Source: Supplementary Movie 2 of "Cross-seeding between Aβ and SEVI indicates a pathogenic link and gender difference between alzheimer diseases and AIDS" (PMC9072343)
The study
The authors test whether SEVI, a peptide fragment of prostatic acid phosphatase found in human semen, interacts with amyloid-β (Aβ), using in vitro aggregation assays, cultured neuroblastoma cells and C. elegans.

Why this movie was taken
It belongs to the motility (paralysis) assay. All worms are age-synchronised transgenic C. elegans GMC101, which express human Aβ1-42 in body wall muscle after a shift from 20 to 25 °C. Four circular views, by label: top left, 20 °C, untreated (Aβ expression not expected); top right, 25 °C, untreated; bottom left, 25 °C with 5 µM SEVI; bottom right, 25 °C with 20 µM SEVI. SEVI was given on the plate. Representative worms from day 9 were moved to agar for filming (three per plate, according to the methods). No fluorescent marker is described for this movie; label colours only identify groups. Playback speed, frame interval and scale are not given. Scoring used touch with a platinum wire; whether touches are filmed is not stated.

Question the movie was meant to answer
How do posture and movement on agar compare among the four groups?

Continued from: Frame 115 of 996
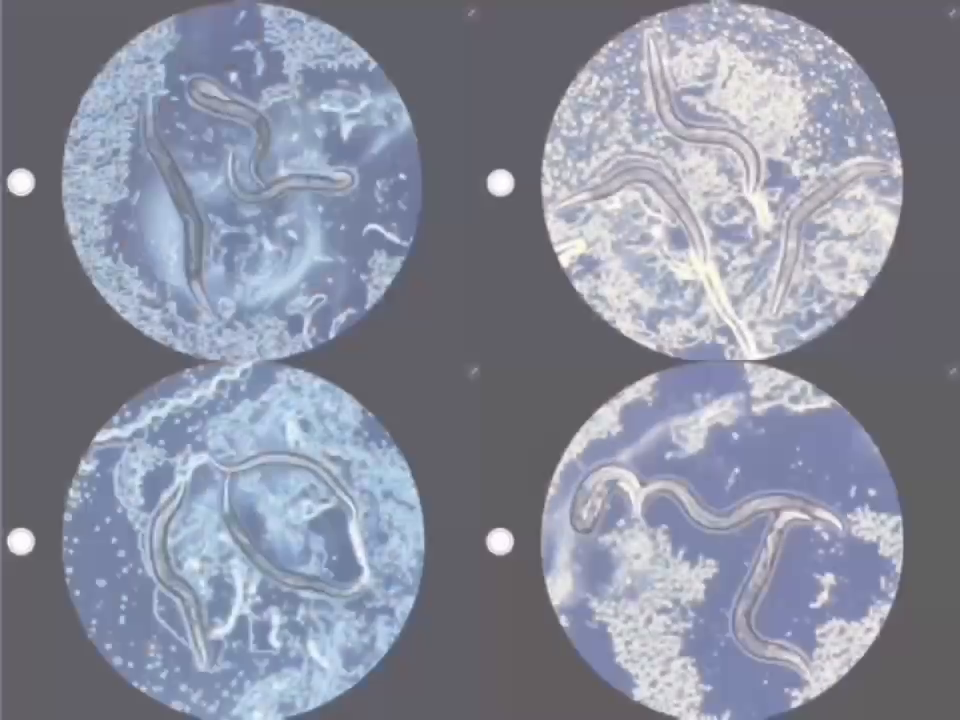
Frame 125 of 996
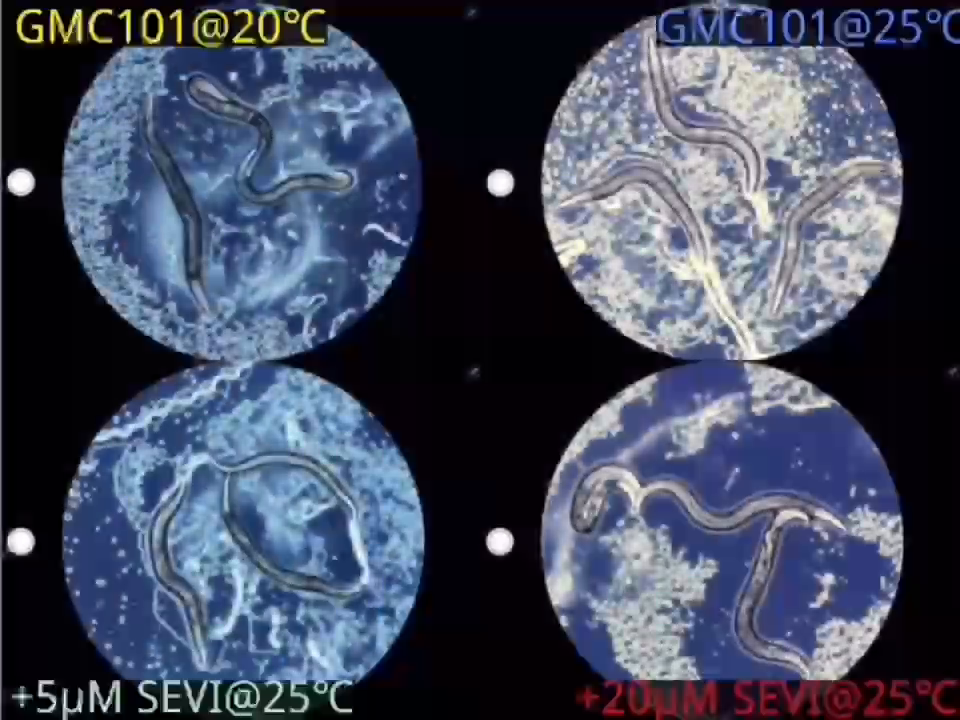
The 20 °C worms now show clear muscle activity. The slender free end of the bent pair completes its inward swing and comes to lie against its partner's trunk, so that the two look like one continuous strand. The end was free until it arrived, so its own body wall muscle probably drove it. Taper alone does not tell head from tail in an adult hermaphrodite. The blunt outer limits of the pair are not body ends but tight folds: in one, a pale slender end lies back along its own trunk. Both worms are therefore folded as well as touching.

Meanwhile the trunks of the three 25 °C groups keep the same curves and contacts. No bend has yet travelled along a whole trunk, and the nearly straight 20 °C worm has barely moved. The contrast fits preserved muscle at 20 °C, but the interval is too short to call the SEVI-treated or untreated 25 °C worms paralysed, or to rank them.

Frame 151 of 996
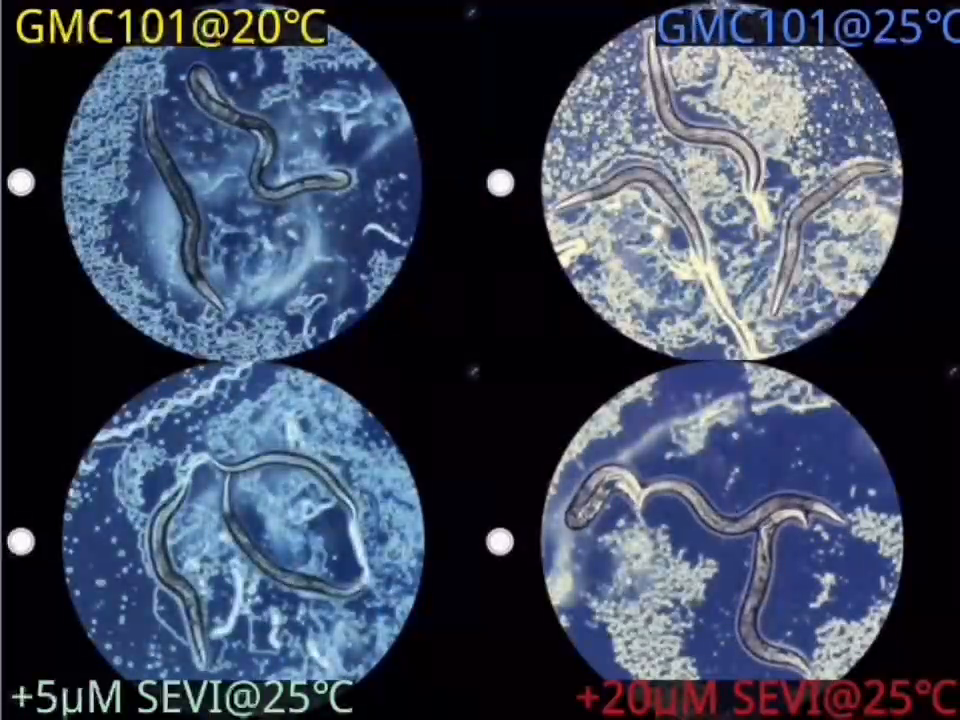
The 20 °C worms now show contraction along the trunk. The nearly straight animal deepens into a shallow S, its lower end swinging sideways while its upper end stays almost in place. It touches no neighbour, so its own body wall muscle must be producing the bend. In the pair, the slender pale end slides along its partner's trunk, which suggests that this worm is advancing rather than only bending.

With 20 µM SEVI two bodies move. A worm folded double, with its blunt fold outermost and both pale ends near its neighbour, opens the fold slightly, so muscle in mid-trunk is active or relaxing. Next to it a long sinuous worm shifts its bend and far end, and the third worm's hooked tip keeps contact with it. Muscle there still responds to motor neurons, but contact leaves open how much of each shift is passive.

The untreated 25 °C and 5 µM SEVI worms keep their trunk postures. No worm has yet crawled away, so a SEVI effect cannot be inferred.

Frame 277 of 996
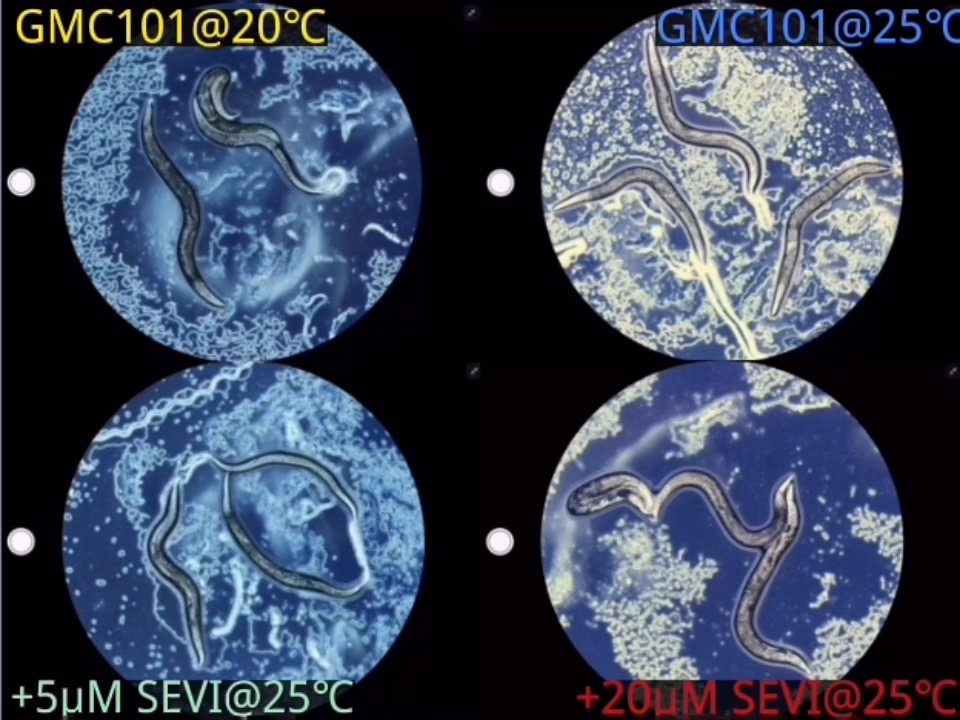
One 20 °C worm is now crawling along its partner, the clearest evidence so far that body wall muscle there still produces propulsion. Its slender leading end glides along the partner's trunk toward the partner's fold, so that the two bodies lie side by side and look like one thick worm, while its trailing end unfolds and withdraws, leaving a bright mark on the agar. If the leading end is the head, this is forward crawling. The partner makes the deep hook at the far side: its own pale end bends out from the fold and curls. The left worm swings its lower end and deepens its S without moving far.

At 20 µM SEVI, the folded worm's blunt fold lifts, a mid-trunk bend deepens in the sinuous worm, and the ends of that worm and the third worm come together and swing from sideways to upright, so muscle beyond the tips contracts. At 5 µM, one worm sharpens its bend as its upper end shifts; the two trunks of the loop stay fixed. The untreated 25 °C worms hold their arcs. This pattern is compatible with less paralysis under SEVI, but with so few animals and no visible touch test, rest remains possible.

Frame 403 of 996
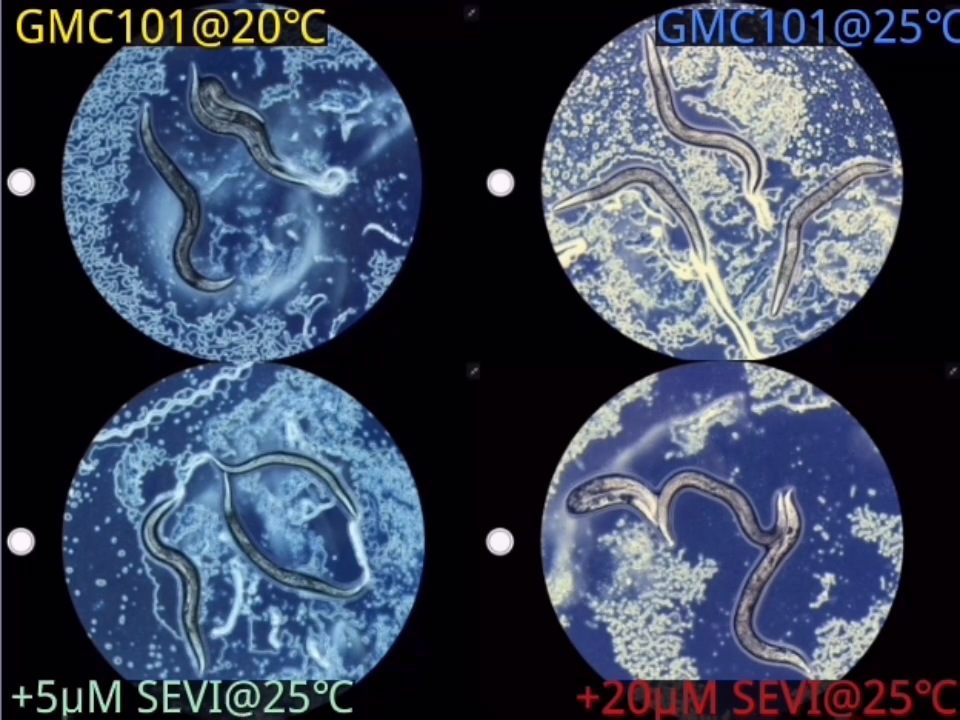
The 20 °C worms combine crawling with head-like searching. In the isolated animal, the lower end hooks sideways, relaxes and hooks again while the trunk behind it bends more deeply, so muscle on both sides is being used. In the pair, the crawling worm's slender end emerges beyond the partner's fold and probes outward, as its trailing end draws out of the bright mark and lengthens it. The partner stays folded, with its own pale end extending along the shared trunk. The two bodies lie so close that they resemble one worm in a tight turn.

With 5 µM SEVI, the isolated worm's upper end withdraws along its groove and its upper bend deepens and moves toward that end. In the loop both trunks stay in place, but each worm flexes one end: a slender end tilts sideways and, on the far side, a curved tip straightens. At 20 µM, the sinuous worm slides a short way along its own body path, one end extending past the contact while its other end shows beside the third worm's upright tip. Untreated 25 °C worms remain fixed. Their longer stillness makes impaired trunk function more likely, but without a visible touch response, paralysis is not proven.

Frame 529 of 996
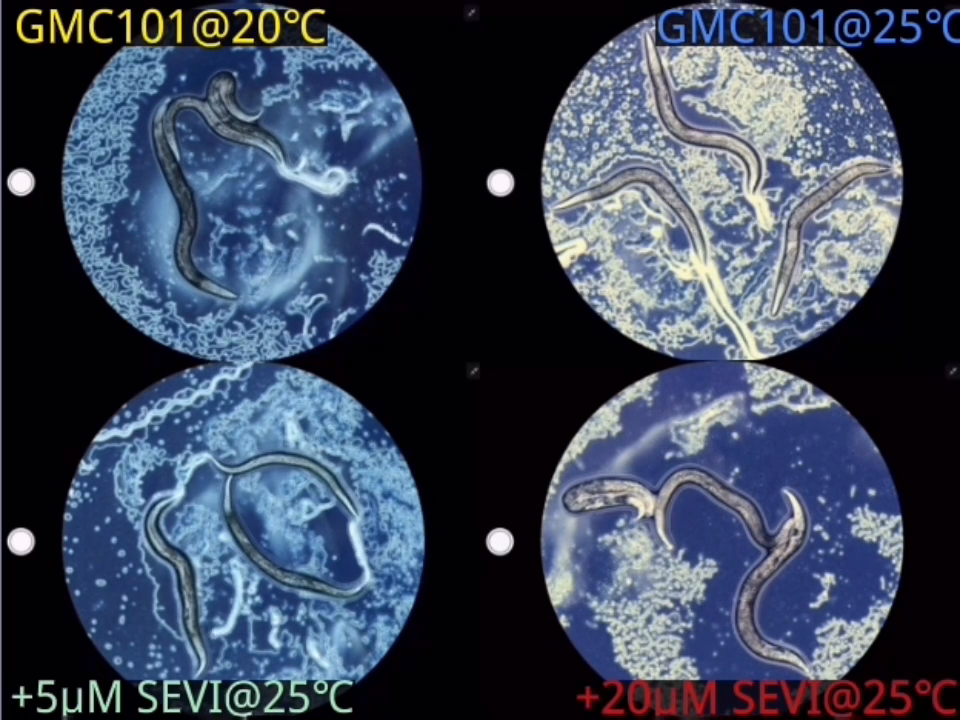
The 20 °C worms again combine propulsion with searching. The crawling worm's slender end reaches out from the tangle, arches across the gap and slides onto the upper trunk of the left worm. This is too long a reach for passive displacement, so body wall muscle is advancing it. Its partner, still folded, curls its pale end out beside the fold, while a further tapered end draws back and hooks near the surface mark. The left worm's hooked lower end relaxes.

At 20 µM SEVI, the two ends that stood side by side part: the sinuous worm's end slips down out of sight along the third worm, whose upright tip then bows. On the far side, one pale end of the folded worm peels away and curls. Muscle contraction persists, but net crawling is weak.

The isolated 5 µM worm is quiet at first, then begins to ease its upper bend and hooks its lower tip. In the loop, the slender end swings to the opposite side while both trunks stay fixed. The untreated 25 °C worms keep their arcs. Any SEVI benefit therefore appears partial here, and contact between worms still complicates it.

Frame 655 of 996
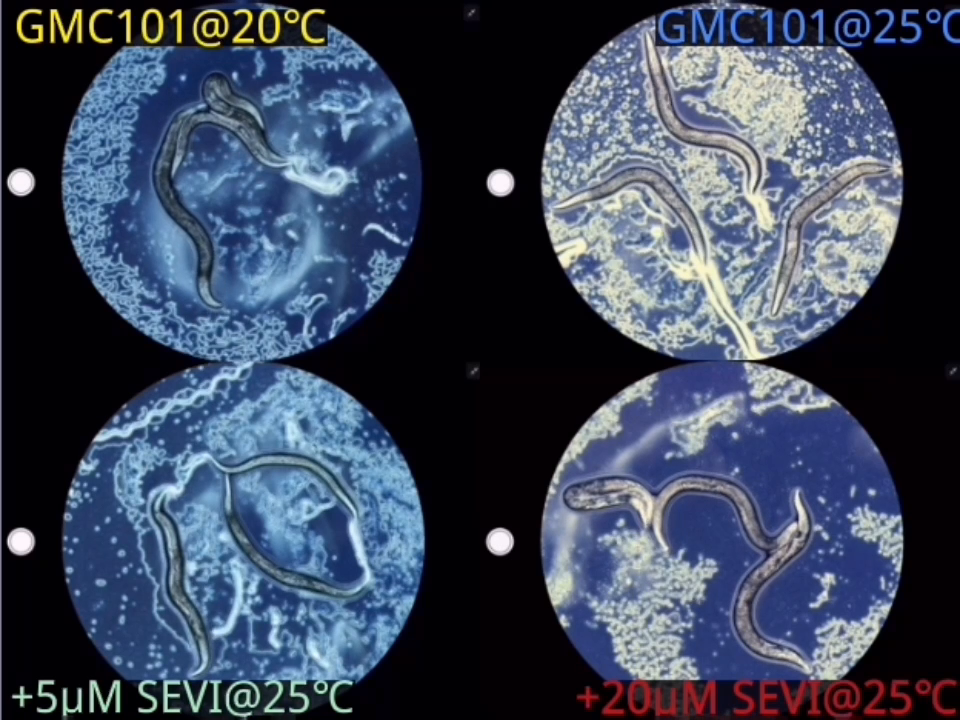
Body wall muscle at 20 °C produces a travelling bend. The left worm's free lower tip swings from pointing sideways to pointing down, and the bend formed behind it moves up the trunk; the tip then hooks sideways again as the trunk returns to an S. In forward crawling the wave runs from head to tail (PMC6173582), so this tip, pale ahead of the darker gut, is probably the head. Beside it, the worm that crossed the gap pushes more body across, and the bridge between the worms thickens. The partner's curled end draws in against the trunk.

With 5 µM SEVI, the isolated worm makes its largest change: its deep upper bend runs out toward the upper end, the trunk nearly straightens, and an opposite bend appears lower down. The order suggests coordinated contraction along the trunk, though travel is small. In the loop only the ends flex. At 20 µM, the upright tip unbows and the adjoining arch flattens with little travel.

The untreated 25 °C trunks hold their arcs, but one worm's pale tip bends very slightly against an unchanged background, so not all muscle there is necessarily silent. SEVI-exposed muscle remains active in some worms, but short of vigorous crawling.

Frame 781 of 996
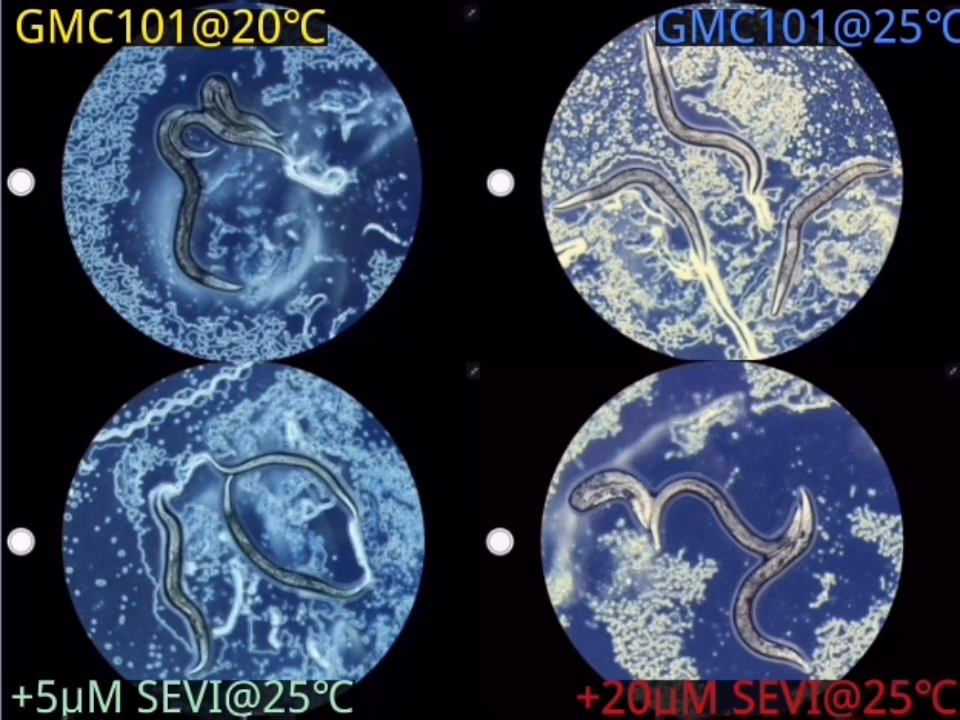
The 20 °C worms keep working their body wall muscle at both ends of the tangled group. In the left worm, the earlier bend continues up the trunk while the free lower tip sweeps sideways, eases downward and hooks sideways again, so contraction reaches well beyond the tip. Higher up, the slender leading end of the worm that had crossed onto this trunk peels away and curls tightly inside the arch. A tapered end also separates beside the fold. These worms are actively repositioning, with little net travel.

At 20 µM SEVI, the upright end bows outward again, the arch slopes more and the folded worm shifts its blunt fold, so contraction persists without clear crawling. With 5 µM, the isolated worm deepens its new lower bend while its upper trunk begins to curve the other way, and the slender end in the loop hooks sideways while both trunks stay fixed.

Untreated 25 °C trunks still hold their arcs, and the one slightly bent tip stays bent, continuing to fit severe muscle impairment with perhaps a trace of tip movement. Any SEVI-associated movement remains weaker than at 20 °C.

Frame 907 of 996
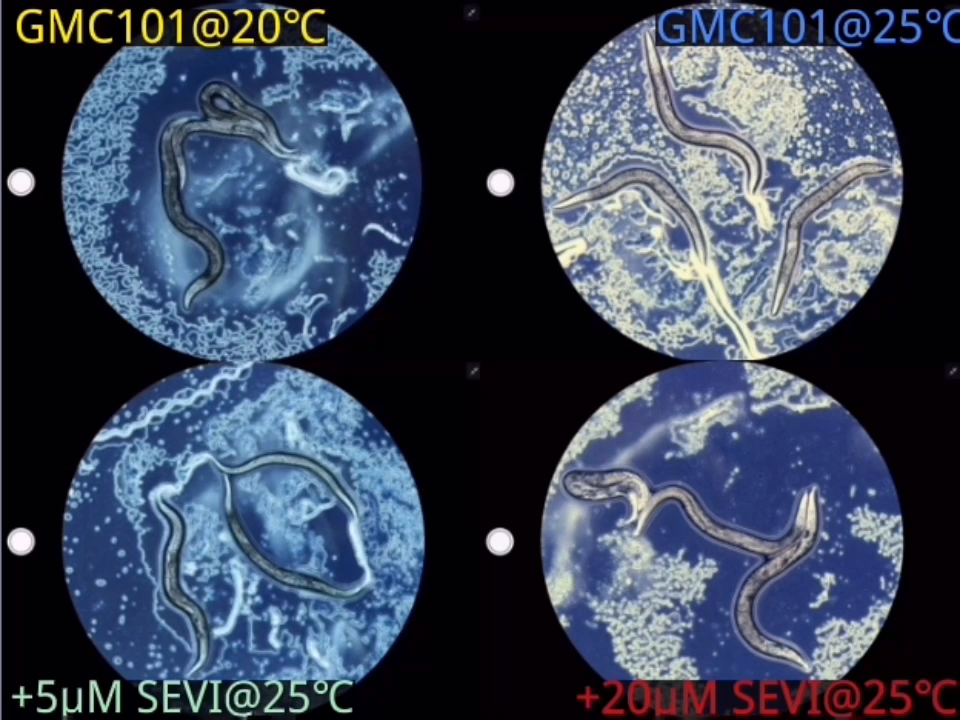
The left 20 °C worm passes a second, larger bend along the trunk, the signature of coordinated crawling muscle. Its pale free tip holds the sideways hook at first, then swings down and across to the opposite side. The earlier bend moves up the trunk while a new, opposite one forms behind the tip, so dorsal and ventral muscle contract in sequence. A wave starting at this tip again supports its being the head and fits forward crawling, although net travel is small, perhaps because of the tangle. The neighbour's curled leading end quickly uncurls and extends along this trunk, then starts to draw back, and the partner's fold opens into a small loop.

At 20 µM SEVI, the arch flattens strongly as the sinuous worm's hanging end draws back and its other end shows again beside the third worm's upright tip, so this worm partly reverses its earlier slide. The folded worm's blunt end straightens outward. No clear travelling wave appears, and contact may contribute. The isolated 5 µM worm deepens its upper bend slightly; in the loop the slender end swings back while the trunks stay fixed.

The untreated 25 °C trunks stay fixed, and the slightly bent tip straightens again. The ranking remains illustrative, and stillness without visible touch does not prove paralysis.

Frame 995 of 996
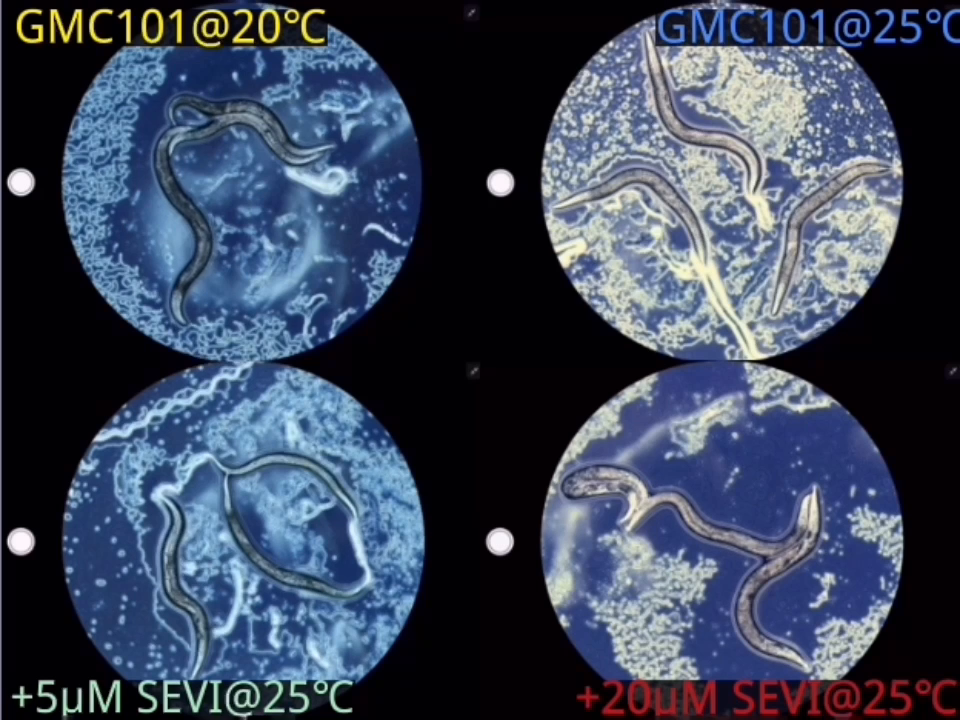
The 20 °C worms keep generating coordinated bends to the end of the movie. The left worm's free tip first hooks sideways, then swings down and reaches beyond its earlier position, while the bend behind it moves up the trunk and becomes shallower. A bend travelling away from an advancing tip fits forward crawling and strengthens the reading of this tip as the head. In the tangle, the slender end lying along the left worm retreats as tapered ends on the far side slide out past the bright surface mark, so the worm that had crossed the gap is probably backing out. The partner's small loop shifts toward the left worm.

With 20 µM SEVI, the arch flattens slightly and the ends shift, without clear crawling. The isolated 5 µM worm changes its S slightly, and in the loop only the slender end moves. The untreated 25 °C trunks hold their arcs throughout, apart from the one faint tip bend seen earlier.

The final ranking, 20 °C most active, SEVI worms partly active and untreated 25 °C almost still, is compatible with SEVI partly preserving muscle function. About three worms per view and no visible touch test cannot establish that, or show whether Aβ aggregation changed.

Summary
Crawling in C. elegans depends on motor neurons contracting body wall muscle alternately on the dorsal and ventral sides, so that bends travel along the trunk. GMC101 tests this system because warming loads that muscle with Aβ; in the original strain paper, adults kept moving at 20 °C but were paralysed within 48 h at 25 °C (PMC3519830). The frame interval is unknown, so times are frame numbers. Titles and labels run to about frame 100, and worms are clear from 107. At 20 °C a slender end is already swinging by 115; one worm crawls along its folded partner (125–403), crosses to the left worm (by 529) and later backs out (907–995), while the left worm passes bends up its trunk (about 590–760 and 837–995). At 20 µM SEVI, three touching worms swing their ends, and one slides a short way along its own path and partly back (151–995). At 5 µM, the isolated worm bends, straightens (541–613) and forms the opposite bend (by 655); the two loop worms flex only their ends. Untreated 25 °C trunks hold their arcs throughout (107–995), apart from one faint tip bend (about 550–850).

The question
The movie answers this partly. The 20 °C worms are clearly the most able crawlers, with travelling bends and real displacement (277, 529, 655, 907–995). The untreated 25 °C worms keep shallow arcs or a loose S (107, 403, 995). SEVI-treated worms fall between: the 20 µM worms change posture almost as continuously as the 20 °C worms but travel little (151–907), and at 5 µM one worm reshapes its whole trunk (277–781) while two move only their ends. This is compatible with SEVI partly preserving movement, perhaps more at 20 µM. In the authors' companion recording in liquid, an untreated 25 °C worm likewise keeps one posture while SEVI-treated worms bend. About three selected worms per view, body contact and no visible touch test leave the dose order and paralysis unproven. Aβ aggregation is not shown.

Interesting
First, loss of movement seems graded along the body. In the 5 µM loop, one end of each worm flexes while both trunks stay fixed, and one untreated 25 °C worm slightly bends a pale tip. This resembles other muscle Aβ strains, where worms that move only the head are scored as paralysed (PMC3592812). I am confident of the tip movements, less so that these ends are heads; touch tests and pharyngeal pumping counts would help.

Second, the 20 µM worms bend well beyond the tips without a clear travelling wave. Muscle may contract while force or motor coordination remains poor, though contact could also obstruct crawling. I am moderately confident. Isolated worms could be tracked for curvature with muscle calcium imaging, including SEVI-treated controls lacking Aβ.

Third, the 5 µM worms differ within one view: one bends its whole trunk, two only their ends. A scalloped band nearby is probably a track, so some worm may have crawled earlier. This could reflect uneven muscle decline, SEVI intake or rest. Confidence is low; individual worms could be followed daily, then stained for Aβ deposits, with labelled SEVI to measure uptake.

